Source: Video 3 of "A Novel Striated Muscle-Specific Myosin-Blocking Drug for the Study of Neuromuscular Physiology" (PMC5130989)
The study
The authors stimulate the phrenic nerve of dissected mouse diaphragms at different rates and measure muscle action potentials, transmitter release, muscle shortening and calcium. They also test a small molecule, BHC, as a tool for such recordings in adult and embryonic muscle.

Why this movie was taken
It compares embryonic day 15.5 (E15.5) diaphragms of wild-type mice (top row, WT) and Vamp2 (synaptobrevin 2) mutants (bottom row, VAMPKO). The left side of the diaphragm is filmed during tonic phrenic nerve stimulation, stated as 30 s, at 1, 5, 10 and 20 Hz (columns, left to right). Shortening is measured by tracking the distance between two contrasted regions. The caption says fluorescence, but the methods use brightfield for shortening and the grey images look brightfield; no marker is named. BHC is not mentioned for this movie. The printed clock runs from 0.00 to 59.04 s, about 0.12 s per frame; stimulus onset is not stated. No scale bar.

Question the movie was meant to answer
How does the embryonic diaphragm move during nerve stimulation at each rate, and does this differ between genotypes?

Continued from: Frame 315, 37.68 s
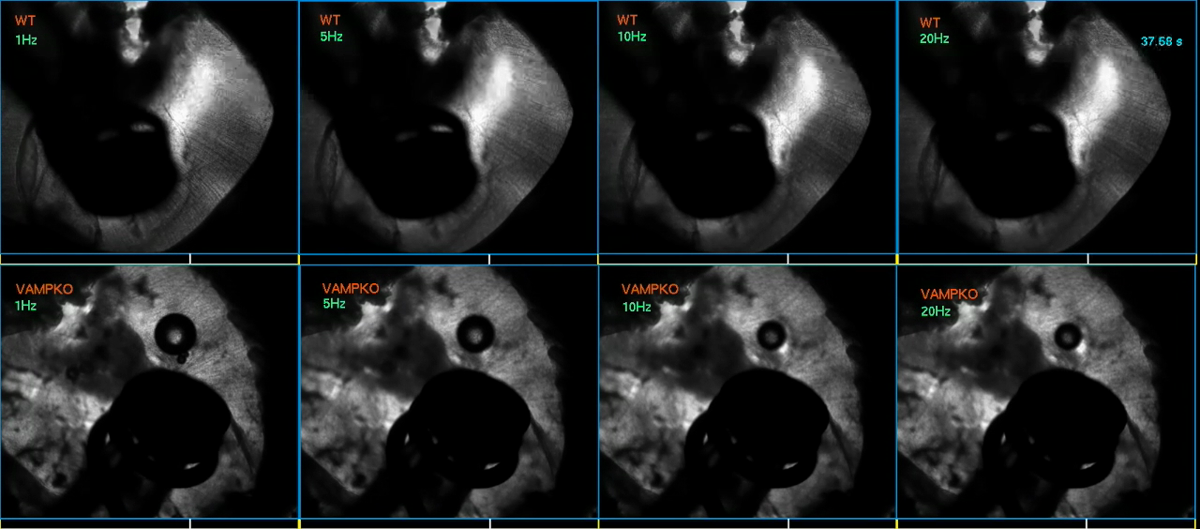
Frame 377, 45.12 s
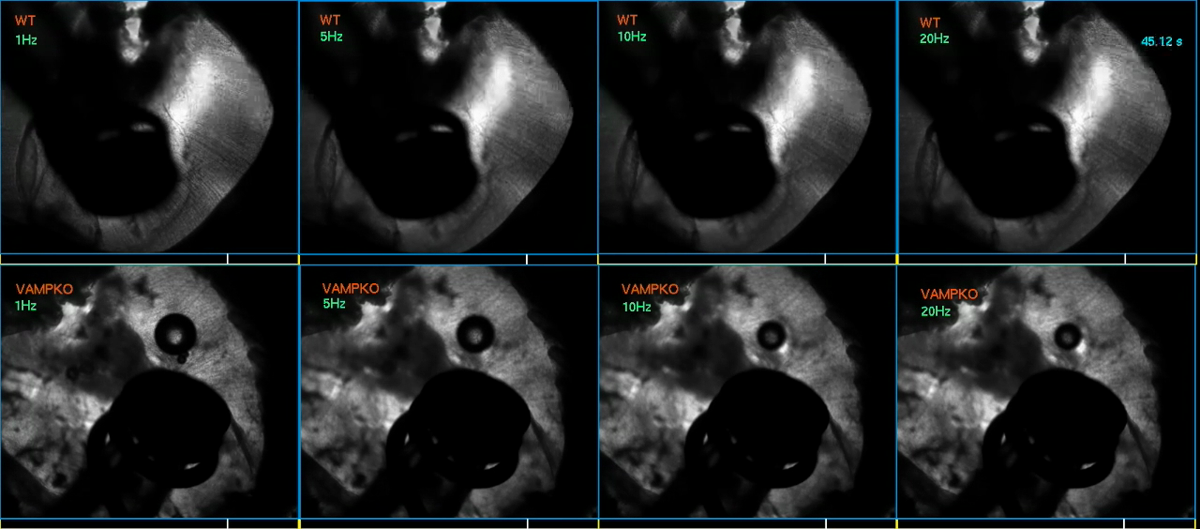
The wild-type muscle at 20 Hz is losing its shortening. After a partial rebound near 39.5 s its inner tissue eases steadily back toward rest, to about 60% of the plateau by 45.12 s. This gradual sag fits transmitter release falling behind demand, or fibres losing force as calcium release or energy supply weakens. At 10 Hz the shortening stays within a few percent of its maximum until about 44.8 s, and at 5 Hz it declines only slightly, so the loss depends on impulse load. At 1 Hz the twitches continue at nearly full size.

From about 44.9 s the 10 Hz muscle drops abruptly, with the 5 Hz muscle beginning to follow. About 30 s have passed since their first response, so this is probably relaxation at the end of stimulation rather than fatigue, with calcium returning to the sarcoplasmic reticulum.

The mutant adds a few more weak contractions of the same strip: at about 37.9 and 44.1 s at 1 Hz, near 40 s at 10 Hz, and in bouts at about 41 to 42 s and 42.5 to 43.8 s at 20 Hz. Transmission is thus intermittent to the end, and never approaches the steady wild-type response.

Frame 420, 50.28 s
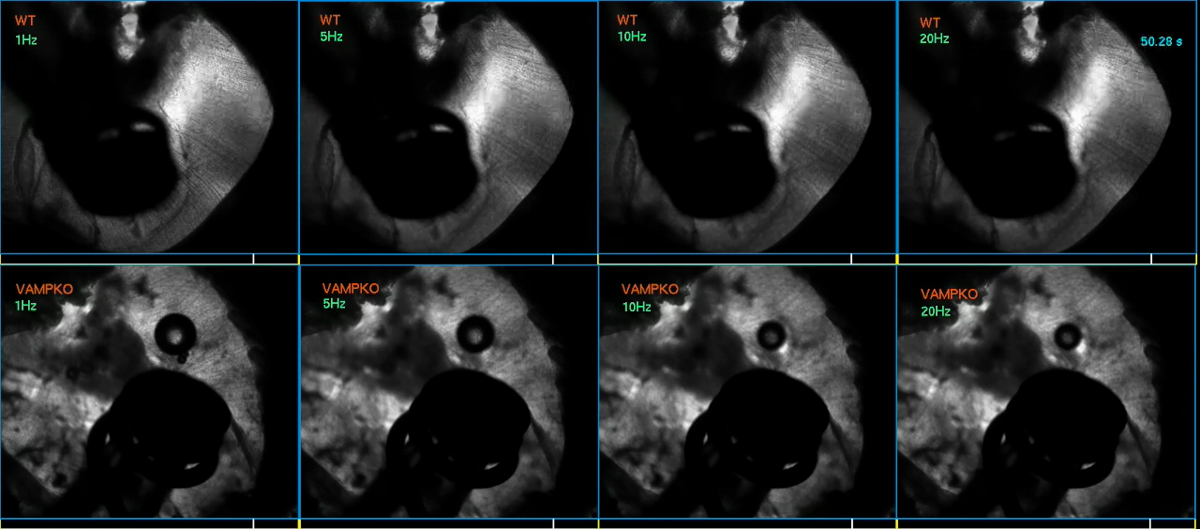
The wild-type diaphragm is relaxing at all four rates, probably because phrenic stimulation has ended: about 30 s have passed since the first responses. At 1 Hz the last twitch peaks at 45.12 s and no other follows. At 5 and 10 Hz the inner tissue moves away from the anchored margin quickly for about a second, then slowly. At 20 Hz there is little sudden drop, because most of the reversible shortening had already been lost during the train.

None of the four returns fully to rest. At 50.28 s the inner tissue is still displaced by about a third to a half of its peak at 1 and 5 Hz and by about half at 10 and 20 Hz, and it is still creeping back. Once acetylcholine release stops, fibres stop firing, the sarcoplasmic reticulum takes calcium back up, and the stretched tissue pulls them long again. The fast phase could be that relaxation; slow calcium clearance, lingering crossbridges or sluggish elastic recoil could explain the slow one.

The mutant's intermittent contractions stop too. After a last faint movement near 45.2 s at 10 Hz, its strip of sheet shows no clear contraction. Their confinement to the stimulus period supports nerve-evoked rather than spontaneous activity.

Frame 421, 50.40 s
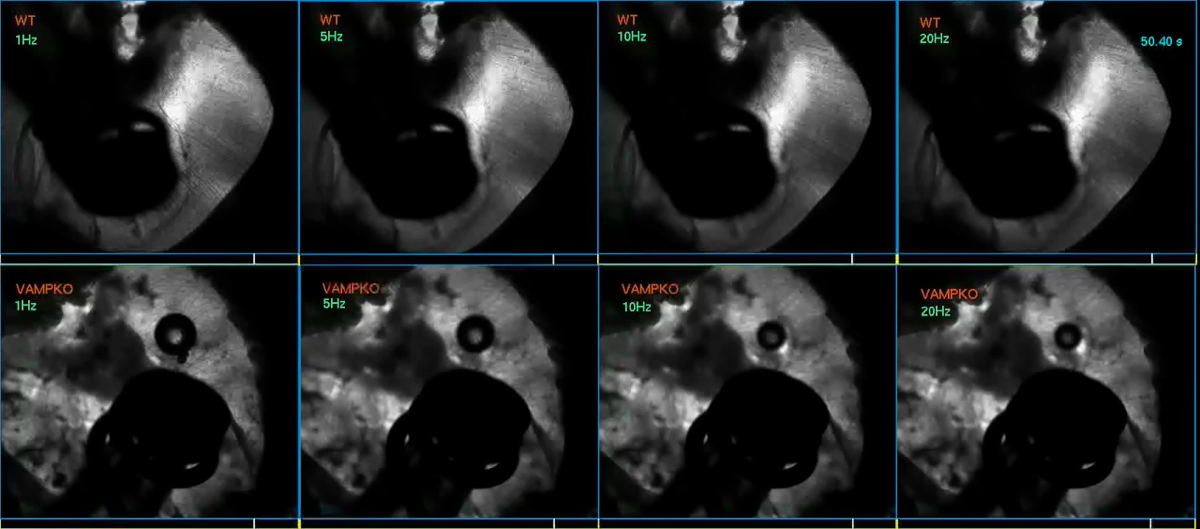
Neither diaphragm moves visibly over these 0.12 s. In the wild type, the inner tissue and inner border keep their positions at all four rates, and the blurring of the striations in every panel is compression. The wild-type muscle still holds a large share of its shortening, most clearly after 10 and 20 Hz, so any further return is too slow to show between neighbouring frames.

That slowness sets this residue apart from ordinary twitch relaxation. At 1 Hz the same muscle lost about half of each twitch in well under a second, whereas this shift has lasted about 5 s after stimulation probably stopped. The half it did not lose between twitches probably belongs to the same slow component. Slow calcium clearance or crossbridge detachment after activity, slow elastic recoil, or a sheet that has settled slightly on its mount could each explain it, and only a longer recovery can separate these.

The mutant is still at every rate, which adds nothing new about its transmission now that the train has probably ended.

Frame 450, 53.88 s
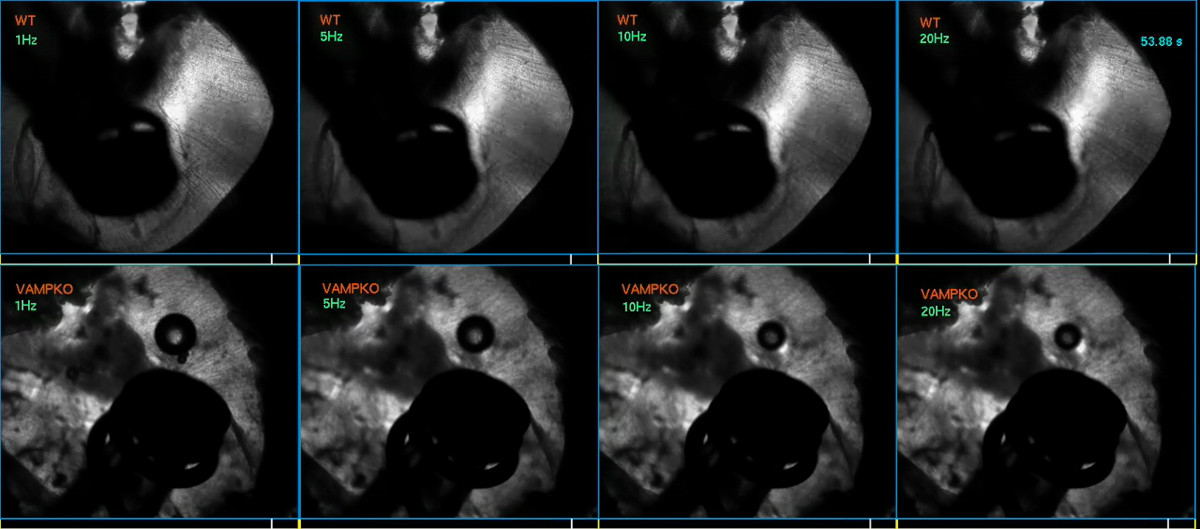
The wild-type diaphragm is quiet but has not finished relaxing. No twitch appears at any rate over these 3.5 s, including three or more full cycles at 1 Hz. This strengthens the case that phrenic stimulation has ended, and it shows no sign of continued firing by the axons or fibres.

The inner tissue creeps further from the anchored margin at all four rates, by only about 2 to 5% of the peak shortening. A residue that is still shrinking, more slowly than at first, fits a slow recovery process such as calcium clearance, crossbridge detachment or elastic recoil. It argues against a sheet that has simply settled in a new position, although settling could account for part of the shift.

The mutant shows no late or spontaneous contraction after the expected train.

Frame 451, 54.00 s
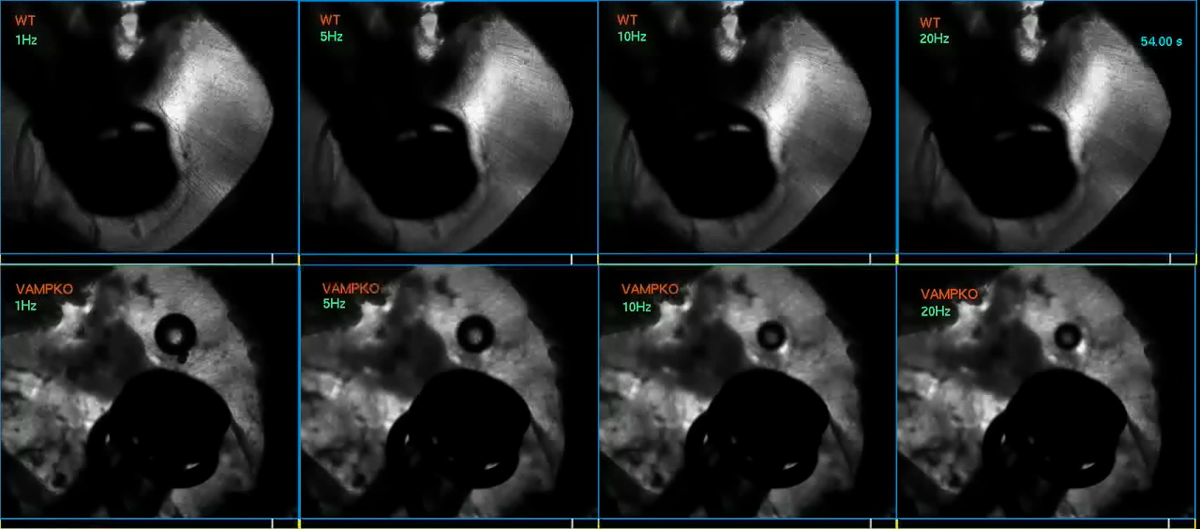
Both diaphragms stay still over these 0.12 s. In wild type and mutant, the inner border, outer margin and marks within the sheet keep their positions at all four rates, and the smoother striations in every panel are compression, not a loss of fibre order.

The interval is too short to test recovery. The wild-type muscle still holds part of its shortening, about half after 10 and 20 Hz, but the slow return seen over the previous 3.5 s would not show between neighbouring frames. The stillness of the wild type fits phrenic axons that are no longer firing. With the nerve probably silent, the mutant's stillness adds nothing about its release; that case rests on the weak, failing contractions it made while the wild type was contracting steadily.

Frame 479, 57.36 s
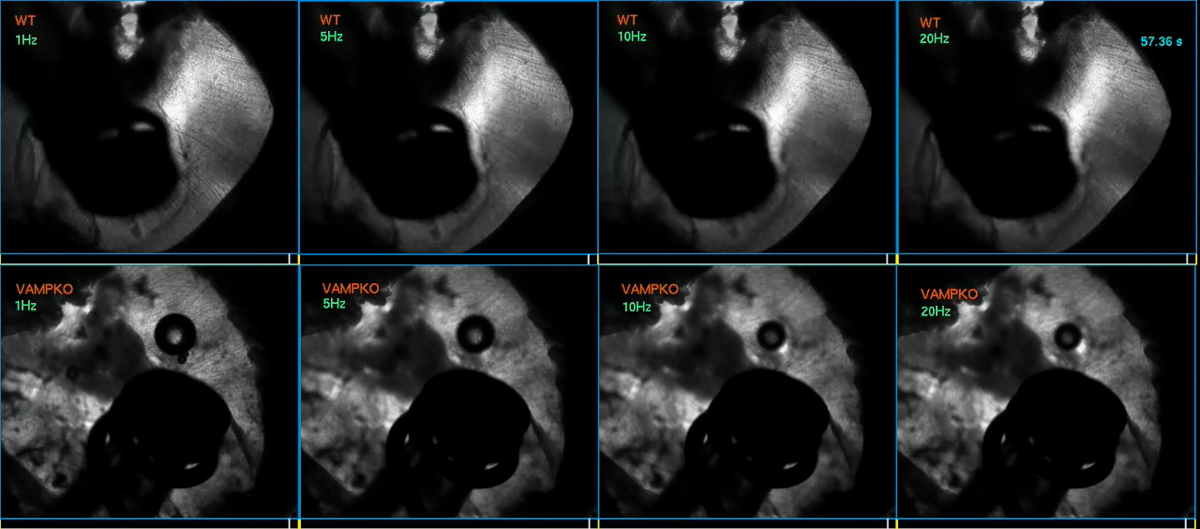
The wild-type muscle continues a very slow return toward rest over another 3.4 s. Its inner tissue creeps a little further from the anchored margin at every rate, less than in the previous interval, and no twitch appears. The 1 Hz muscle is again still through whole one-second cycles, as expected if its phrenic axons are silent.

About 12 s after stimulation probably ended, the remaining displacement is still about half of the peak after 10 and 20 Hz and smaller after 1 and 5 Hz. A movement that keeps slowing resembles a relaxation process nearing its end or a tissue recoiling viscously. Movement alone cannot say how much of the rest is active tension and how much is a passive change in how the sheet lies.

The mutant shows no delayed contraction, so there is no sign of late, unsynchronised transmitter release strong enough to move the muscle. Weaker release could go unseen here.

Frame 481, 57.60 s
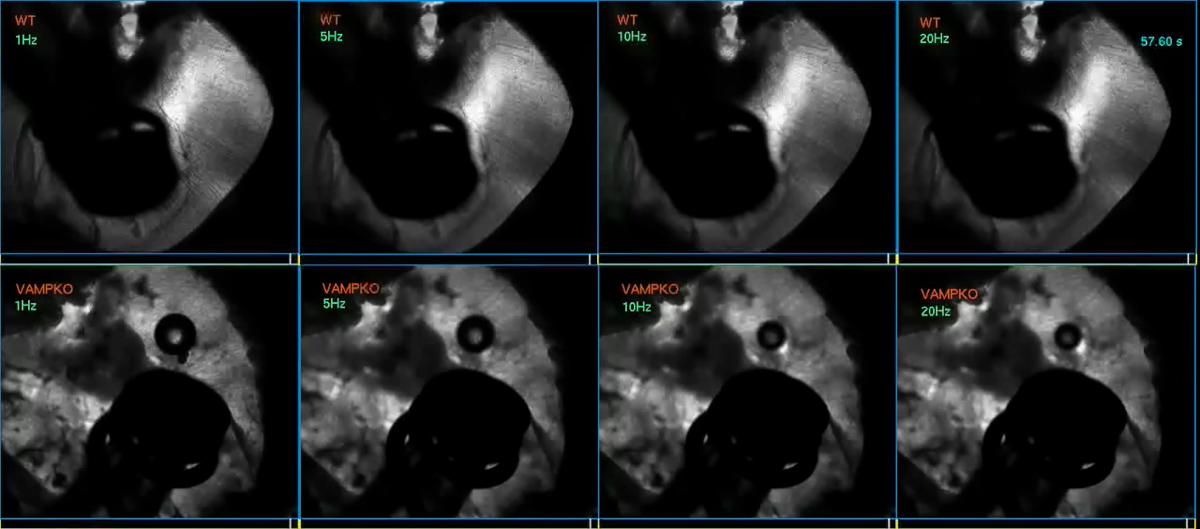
Both diaphragms are still over these 0.24 s. In wild type and mutant, the inner border, outer margin and marks within the sheet hold their positions at all four rates, and the smoother striations are compression again. At 20 Hz this interval would hold four or five impulses, so the wild type's stillness still fits silent phrenic axons. The mutant's stillness adds nothing about its release.

The offset left in the wild type is unchanged, as expected over so short a time. One earlier observation bears on its cause: the wild-type sheet began all four recordings with nearly the same outline, although each now ends visibly displaced. If its runs also went from low to high rate, which is only a guess for this genotype, the offset after 10 Hz must have largely disappeared before the 20 Hz run. That would suit a slow recovery, or a sheet repositioned between runs, better than permanent settling.

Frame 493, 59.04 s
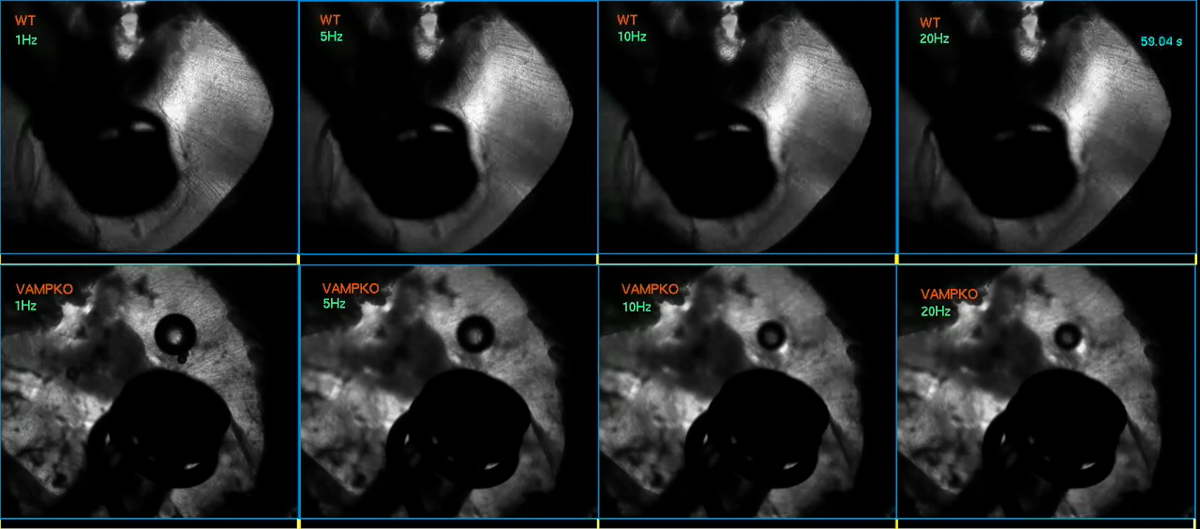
Both diaphragms end the recording without contracting. Over these last 1.4 s, the inner border, outer margin and marks within the sheet hold their positions in wild type and mutant at all four rates. The interval is longer than one 1 Hz cycle, yet the wild-type 1 Hz muscle shows no twitch, so its phrenic axons are probably silent. The wild-type sheet has still not regained its resting position: about 30 to 40% of the peak displacement remains after 1 and 5 Hz and about 40 to 50% after 10 and 20 Hz. It had been shrinking slowly, and its cause is unresolved.

Across the movie, wild-type E15.5 muscle followed every impulse at 1 Hz, summed with a ripple at 5 Hz, held a smooth shortening at 10 Hz and sagged late in the 20 Hz train. The mutant contracted too, but only weakly, in a limited strip of sheet, for about 2 to 5 s at 5 to 20 Hz and with missed beats at 1 Hz, followed by scattered brief bouts until the train ended. So its nerve was probably driven and its fibres could contract. The likeliest fault is evoked acetylcholine release that starts small and fails quickly without synaptobrevin 2, with VAMP1 probably supporting what remains.

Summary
In a working neuromuscular junction, phrenic impulses trigger synaptobrevin 2-dependent acetylcholine release; fibres then fire, release stored calcium and shorten. Both E15.5 diaphragms were at rest until 15.0 s, apart from a few small, local, probably spontaneous contractions in the wild type. Both genotypes then began to contract between 15.00 and 15.48 s. Wild-type inner tissue moved toward the outer margin, which is probably anchored at the ribs. At 1 Hz it twitched about once a second without a miss, relaxing only about half-way between twitches. At 5 Hz it stayed shortened with a ripple, and at 10 and 20 Hz it shortened smoothly. At 20 Hz the shortening wavered from about 29 s and sagged from about 36 s, to about 60% of its plateau by 45.12 s. All four wild-type recordings relaxed from about 45 s, fast and then slowly, and none returned fully to rest. The mutant contracted weakly in one strip of its sheet. This faded by about 19 to 20 s at 5, 10 and 20 Hz, missed most beats at 1 Hz, returned in brief bouts, and stopped at about 45 s. Its evoked release is probably reduced and quick to fail rather than absent.

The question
The movie clearly answers how the wild type moves: separate twitches at 1 Hz, a rippled shortening at 5 Hz about two thirds as large as at 10 and 20 Hz, a smooth shortening at 10 and 20 Hz, a late sag at 20 Hz and incomplete recovery. It also clearly shows a genotype difference, in size, extent and reliability. The first mutant twitch at 1 Hz moved its sheet roughly half as far as in the wild type, and its best 20 Hz response roughly a sixth to a fifth as far; these are rough figures, because different landmarks were tracked and equal magnification is assumed. Because the mutant's movements start with the wild type's, fall on a roughly one-second grid at 1 Hz and stop when the train should end, they are probably nerve-evoked. They show that its fibres can contract. Failing transmitter release is the likeliest cause, but axon conduction failure or poorly formed junctions are not excluded, and there is no stimulus marker. It appears to show one preparation per genotype.

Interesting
1. The mutant transmits intermittently, with long failures followed by brief recovery, as at 34.4 to 36.4 s at 20 Hz. VAMP1 may support a small, easily exhausted release; other work on VAMP1-null mice, which keep about half of their transmission when young, suggests that the two forms partly cover for each other (PMC4092145). I am sure of the movements and fairly sure of the failures, less sure of the cause. Endplate recordings in single and double mutants, with direct muscle stimulation, would test it.

2. Wild-type shortening sags at 20 Hz but hardly at 10 Hz. In the study's calcium movie of another wild-type E15.5 diaphragm, the calcium signal also falls most at 20 Hz. Immature terminals may run short of releasable vesicles, or fibres may release less calcium. I am sure of the sag and unsure of its cause. Endplate recordings during the train, with direct muscle stimulation as it sags, would separate the two.

3. Wild-type inner tissue keeps about 30 to 50% of its peak displacement 14 s after stimulation probably ended, most after 10 and 20 Hz. It is still creeping back late in the movie, and all runs start from similar outlines, so slow recovery seems likelier than permanent settling, though repositioning between runs is possible. Longer filming with force and calcium measurement, and runs in random order, would help.

